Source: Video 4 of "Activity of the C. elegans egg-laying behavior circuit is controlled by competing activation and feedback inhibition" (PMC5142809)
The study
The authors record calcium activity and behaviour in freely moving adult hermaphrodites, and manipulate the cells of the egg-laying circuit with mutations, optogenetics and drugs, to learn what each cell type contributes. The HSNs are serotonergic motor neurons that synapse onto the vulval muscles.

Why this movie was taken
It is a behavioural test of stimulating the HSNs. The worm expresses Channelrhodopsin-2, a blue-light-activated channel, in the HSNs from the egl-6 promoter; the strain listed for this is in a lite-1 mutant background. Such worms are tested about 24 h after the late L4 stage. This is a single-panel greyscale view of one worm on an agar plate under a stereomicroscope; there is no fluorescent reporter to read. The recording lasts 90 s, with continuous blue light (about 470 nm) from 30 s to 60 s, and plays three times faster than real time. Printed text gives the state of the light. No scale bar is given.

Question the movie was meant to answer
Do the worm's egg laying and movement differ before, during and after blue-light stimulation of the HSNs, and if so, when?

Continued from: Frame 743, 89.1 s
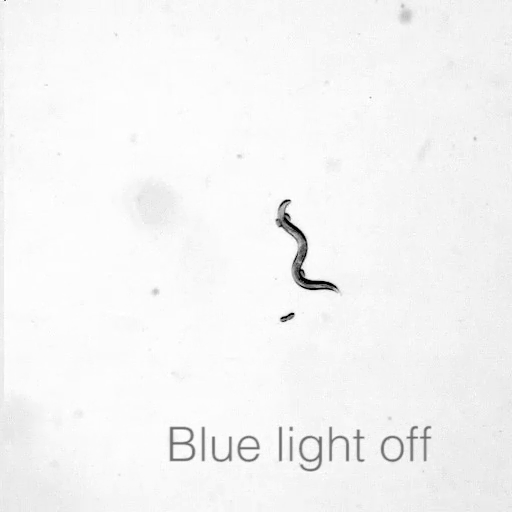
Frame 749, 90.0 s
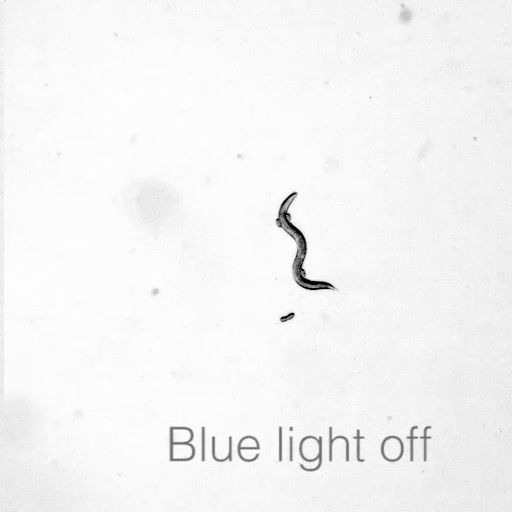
The forward motor circuit keeps the worm crawling, and the egg-laying circuit remains quiet about 22 s after HSN drive ended (about 15 s in real time). Measured against the agar, the tail advances by about 2–3% of a body length in 0.9 s, close to the steadier crawl before light. The hooked head opens, mostly between 89.2 and 89.7 s, so the nose moves farther than the tail. Head muscles on the flexed side are probably relaxing as the opposing muscles take over, while the bends behind hold their places on the agar and guide the body forward.

The third egg beside the rear bend and the last pair beneath the front of the worm stay fixed as the body slides past, so neither is a new egg emerging. The final count is five, with no later release. HSN stimulation was thus followed by repeated laying that ceased at light-off. After it the worm spent over two-fifths of the time backing, which it never did before light, but forward crawling has now returned at its former pace.

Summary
In the egg-laying circuit, HSN motor neurons excite the vulval muscles, which open the vulva to release eggs; from other work, HSNs do this with serotonin and NLP-3 neuropeptides (PMC6363226). Times here are label seconds, each probably about two-thirds of a real second. Before light, the circuit appeared quiet: the worm paused from about 4.5 to 7.5 s, then crawled forward with active head swings, laying nothing and never reversing. Light came on at about 22.4 s. The worm stalled briefly at about 25–28 s, recovered, and slowed at 32–37 s, still without eggs. The vulva released its first egg at 42.1 s, and a short reversal began at once, lasting until about 48 s. A second egg appeared at 52.4 s, a third at 58.1 s and a fourth at 67.1 s, with forward crawling between them. A fifth emerged at 67.7 s, just as the light went off. The worm nearly stalled, reversed from about 72.5 s and again at about 81–83 s, and crawled forward from about 85 s. No new egg appeared by 90 s.

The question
The movie answers this partly: clearly in timing for egg laying in this worm, less so for movement. No eggs were laid before light or in its first 19 s. Five then emerged within 26 s, the last at light-off, and none in the 22 s afterward. In real time, with the 30 s light period as the scale, the first egg came about 13 s after light onset, later events were 4–7 s apart apart from the final pair, and the silence lasted about 15 s. In other work the first two eggs of a spontaneous bout average about 12 s apart (PMC5398689), so the stop is suggestive. While moving forward, the worm averaged about 0.06 body lengths per real second before light, 0.09 under light and 0.06 after. It spent none of the time backing before light, about 13% under light and over 40% after. Faster crawling and more reversals at light-off match other work on HSN stimulation (PMC10081309), but the worm was already speeding up before light. One worm without an unstimulated or retinal-free control cannot exclude a spontaneous bout, and the egl-6 transgene used in other work also marks a few neurons outside the circuit (PMC6363226).

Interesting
First, egg release was delayed by about 13 real seconds and then intermittent, despite continuous light. HSN transmitters may slowly raise vulval muscle excitability while another signal times each contraction. The delay is clear here; the cause is a guess. Vulval muscle calcium imaging during HSN stimulation, with and without serotonin or neuropeptide signalling, could test it.

Second, the worm reversed within a second of the first egg appearing and slowed around the third, but crawled as the second and fourth emerged. Vulval opening may feed back, perhaps through VCs, onto locomotion in a state-dependent way. In the companion movie, the worm with VC stimulation straightens and stops crawling under the same light schedule, so VCs can halt movement, but this worm shows only brief stops. Confidence is low. Aligning speed to many egg releases, with VCs silenced, would test it.

Third, the fourth and fifth eggs emerged about 0.6 s apart around light-off and ended as a pair. One prolonged contraction, or two in quick succession, could expel both. The pair is clear, the mechanism uncertain. Higher-magnification imaging of the vulva with varied light-off times could separate these.

